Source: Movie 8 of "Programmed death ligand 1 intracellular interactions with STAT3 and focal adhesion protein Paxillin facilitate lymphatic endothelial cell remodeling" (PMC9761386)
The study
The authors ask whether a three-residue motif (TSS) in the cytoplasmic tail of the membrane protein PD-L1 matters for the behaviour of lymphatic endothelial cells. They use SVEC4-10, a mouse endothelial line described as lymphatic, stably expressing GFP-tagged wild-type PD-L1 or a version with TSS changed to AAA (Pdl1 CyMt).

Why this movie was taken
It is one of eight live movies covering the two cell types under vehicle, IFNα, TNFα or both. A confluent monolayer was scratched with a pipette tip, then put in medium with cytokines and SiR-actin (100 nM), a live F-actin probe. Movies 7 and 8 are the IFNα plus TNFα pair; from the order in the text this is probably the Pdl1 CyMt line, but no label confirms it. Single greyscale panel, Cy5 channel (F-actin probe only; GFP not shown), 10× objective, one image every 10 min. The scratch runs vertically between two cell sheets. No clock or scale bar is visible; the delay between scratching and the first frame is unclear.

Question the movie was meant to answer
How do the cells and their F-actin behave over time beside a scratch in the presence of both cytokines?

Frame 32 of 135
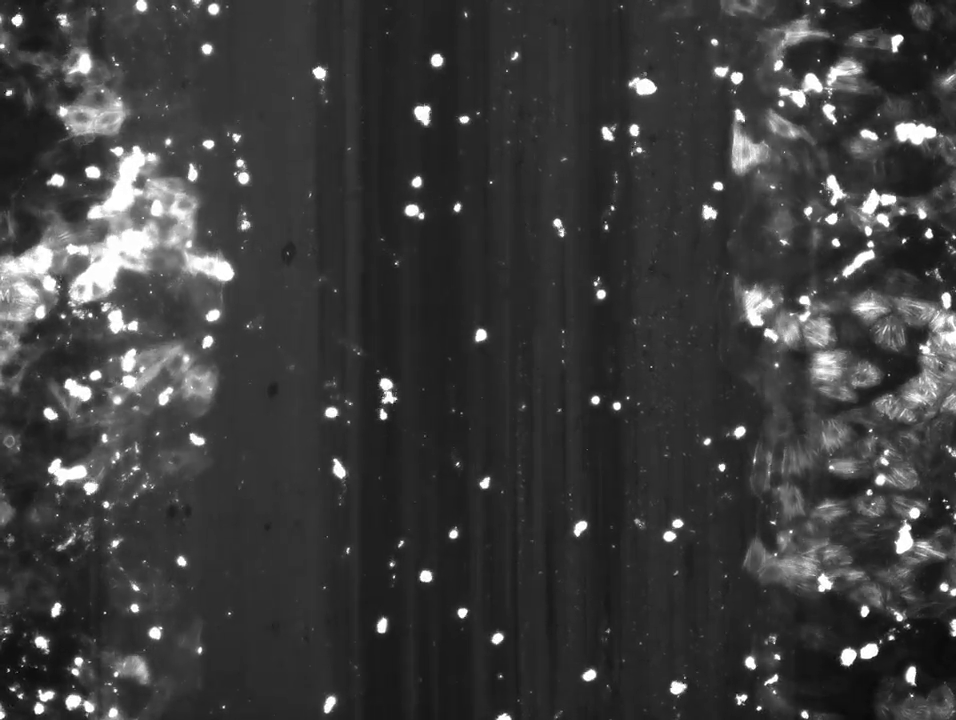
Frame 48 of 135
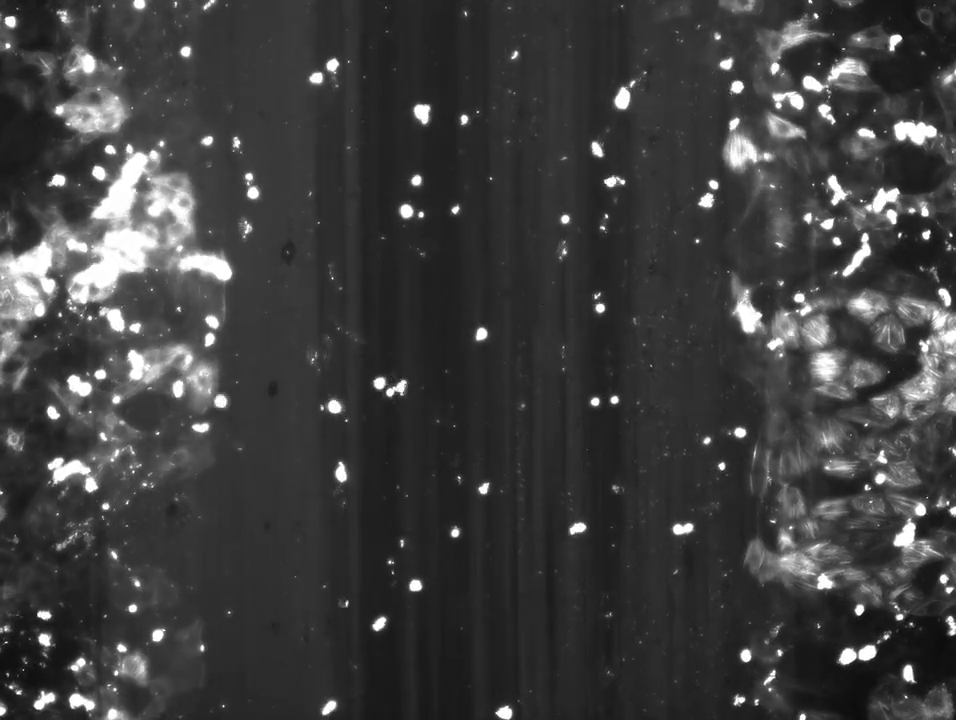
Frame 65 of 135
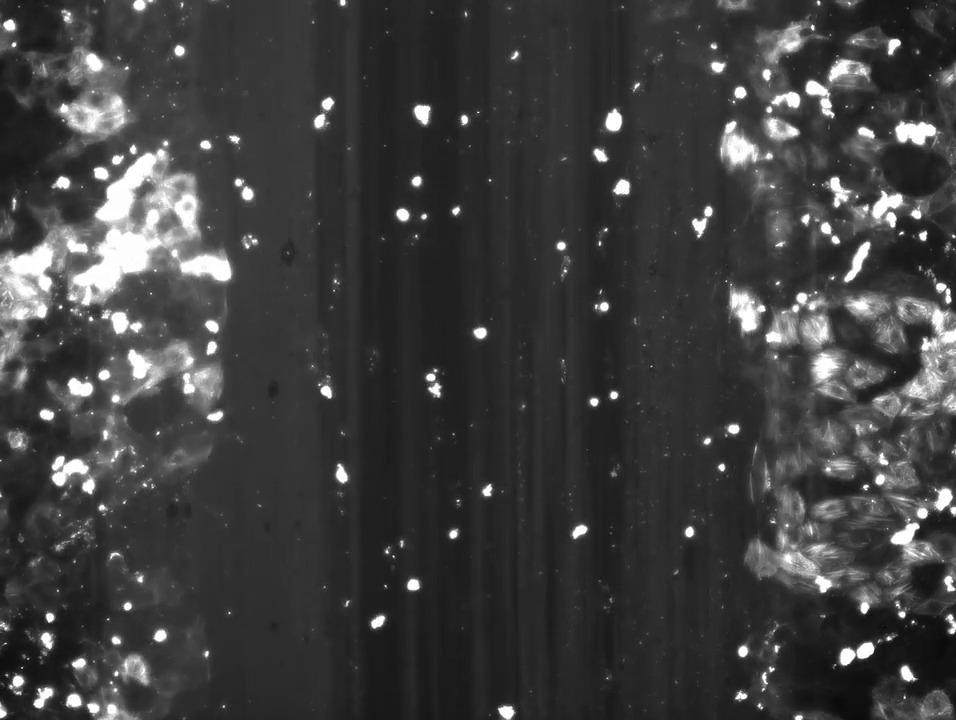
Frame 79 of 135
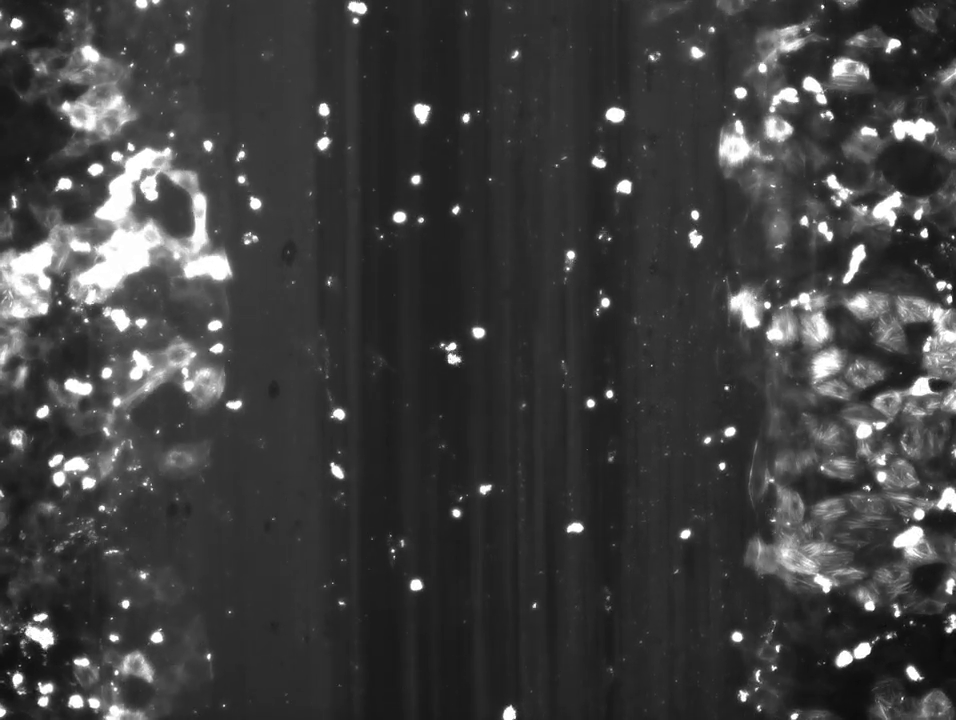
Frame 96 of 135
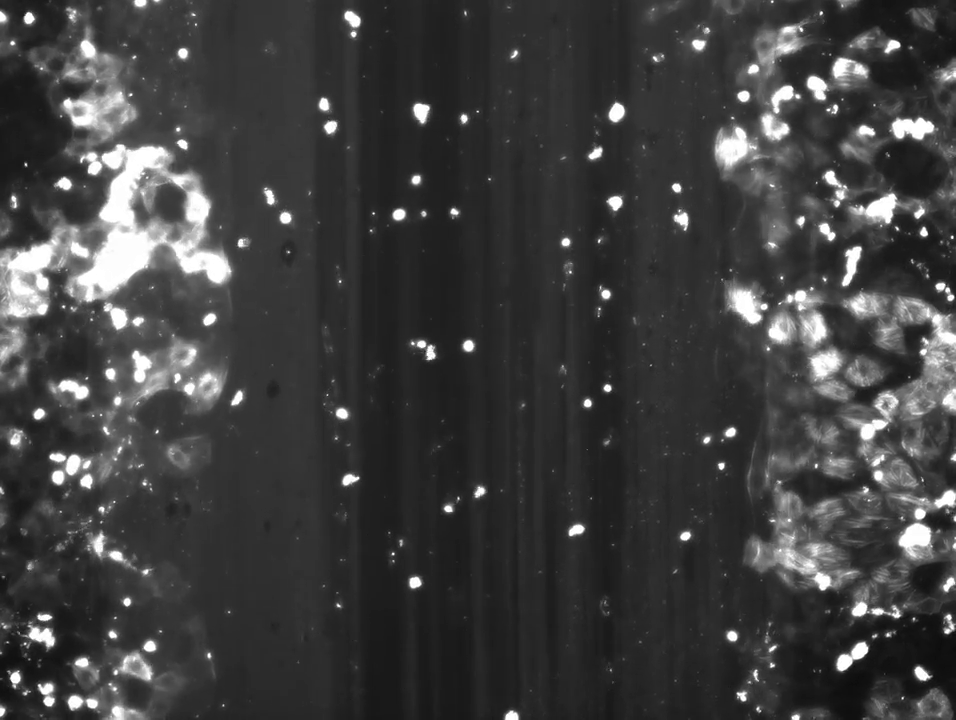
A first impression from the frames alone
Bright F-actin cords meet in an X before the sheet tears there. Frames 65 to 73 show bright cords outlining and crossing the cluster. By frame 77 the crossing has gone and a hole with a dense F-actin rim occupies the site. The earlier hole behind the fan-shaped cell opened in a faintly labelled area with no comparable cords. Inference: there may be two failure routes, rupture of a tension-bearing actin network and recoil of a thin, weakly held cell. A central cell rounding up, for death or division, could also break the network.

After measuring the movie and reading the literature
A taut cell patch springs open, then heals
In one patch of a sheet of mouse vessel-lining cells, bright actin strands vanished within a single 10-minute step, a hole opened as the neighbours sprang outward and one nearby cell balled up, and the hole then healed; whether the strands broke first or the cell let go first cannot be told.

What cannot be said comes first. The movie carries F-actin alone, every 10 minutes, so tension, division and the order of events are inferred. The one automated test of whether cords foretell holes failed on the visible case through saturation; its numbers (AUC 0.25-0.47) lean against a link and should not be used either way.

What is seen is one clear event. In the bright left patch, cords meet in an X from about frame 62 and are sharpest at 72-74. Between frames 74 and 75 they vanish, and the site falls to the brightness of bare dish while dark area jumps from 314 to 1695 px. That is one interval, two frames earlier than the first reader could see. The field shifts by less than a pixel. The hole shrinks to 118 px by frame 117. Much of the 'dense rim' is saturated neighbours pressed flat.

Two facts the stills hid matter. First, neighbours sprang outward: mean 1.7 px, where none of 101 other intervals at that spot exceeded 0.7. Second, a bright body appears at the hole's edge in the same first open frame, becomes a ball by frame 82 and disperses into apparently two thin cells by about 90.

The ball looks like a dividing cell, and at least four comparison cells round and split on a similar schedule. But in 8 of 8 comparison rounding events neighbours did not recoil at the event. Rounding alone is therefore not enough. Recoil did accompany two other failures, in Movie 6 (no ball; weak by median) and Movie 7, making 3 of 13 hand-picked events. The simplest reading is a taut patch that gave way. Whether a cell let go first (0.42) or the cords snapped and freed it (0.40) is undecided. Division itself is about even odds, because the ball's second lobe may be a round body that had sat there since frame 18.

So the first reader's observation stands, and rupture of a tensed network remains a fair possibility. The refuter it named, a cell rounding first, is neither met nor excluded. Two failure routes are not shown.

The source passages, Figs 2 and 3 and the supplement legends do not report the event; supplement images could not be displayed. Contraction-driven holes with tearing cells are described in smooth-muscle sheets (PMC10008632), and a review already notes that rounding cells may pull on neighbours in stretched sheets (PMC7423972). What is left is a single endothelial example, with a stabilising actin probe present. One-minute imaging with nuclear and myosin markers would settle the order.

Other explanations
1. Cord network ruptures first, the cell rounds because it is cut loose (first reader): 0.40. For: cords sharpen and the dark area shrinks 661 -> 314 px before opening; recoil; 0 of 8 rounding events recoil; mmc6 tears without a ball. Against: nothing separates rupture from rounding in time; no general link of cords to holes shown.
2. A cell lets go first (mitosis or detachment) in a taut patch: 0.42, see above. Against: 0 of 8 rounding events show the recoil, so special tension here must be assumed.
3. Ordinary mitotic rounding with no mechanical failure: 0.07. For: vacated area in one detector 1404 px versus 1198 (mmc2) and about 1000 (main, frame 110); refilling. Against: recoil.
4. Death or extrusion: 0.09. For: long-standing round bright body beside the cords; in serum-free medium with both cytokines, caspase-positive counts rise over time (Fig. 2E). Against: the ball disperses into spread material and the hole refills. No death marker in the movie.
5. Drift, focus, splice or display: 0.02 (shift <1 px; frames 74 and 75 are distinct; bare-dish floor reached).

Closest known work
Nearest opened: PMC10008632 (by keyword): smooth-muscle sheets open holes by contraction, with strained cells spanning the hole that tear off and release tension, modelled as brittle fracture. Same: sudden hole, recoil, inferred tension. Different: lymphatic-type endothelial line with cytokines; this hole heals rather than seeding a cluster. Left as new: only a single endothelial example with F-actin cords visible before failure and a cell rounding in the same step.
PMC11525174 (opened by keyword): epithelial monolayers rupture under stretch or raised contractility; suspended MDCK.
PMC13469578 (opened by keyword): spontaneous holes at stress-concentrating defects, mainly a model; cites experiments where division is not necessary.
PMC7423972 (review, opened by keyword): in flat, stretched epithelia rounding cells may pull on neighbours, but junctions normally persist; the coupling considered here is thus anticipated.
Not opened (abstracts only): PMC8396467, PMC12454053.

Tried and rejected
1. Cords predict holes: NOT supported and not validly tested. Window ridge score gave AUC 0.25-0.47 in six movies, i.e. strong ridges were if anything less often followed by holes. It scored the target 0 at frames 70 and 73 because saturated pixels were masked, and its 'holes' probably include departing debris, so it cannot count either way. First version crashed.
2. Dense optical flow gave inconsistent displacements; it also shows the right-hand cell moving 2.5 and 6.2 px in the two intervals before the tear, which the patch matching at the site does not show. Not relied on.
3. First patch-matching run used masks that failed for one event (25 px); a check replaces it with fixed rings, more events and a null from all other intervals. mmc6's recoil is weak by median (0.0).
4. Calling all comparison events mitoses: withdrawn. Of six shown frame by frame, four split clearly (mmc2 93, mmc1 39, mmc1 20, mmc4 72), one fragments (main 110, may be death), one runs out of movie (mmc2 127). The two added in a check (mmc1 67, mmc7 15) were not followed to division.
5. Round body present since frame 18 as trigger: no evidence from timing, not excluded as the second lobe of the ball.
6. Cytokine or genotype effect: recoil events lie in mmc6, mmc7 and mmc8, none among the selected events of mmc1, mmc2, mmc4; three hand-picked events cannot support a comparison.
7. Two failure routes: single examples; the earlier fan-cell hole was not measured.

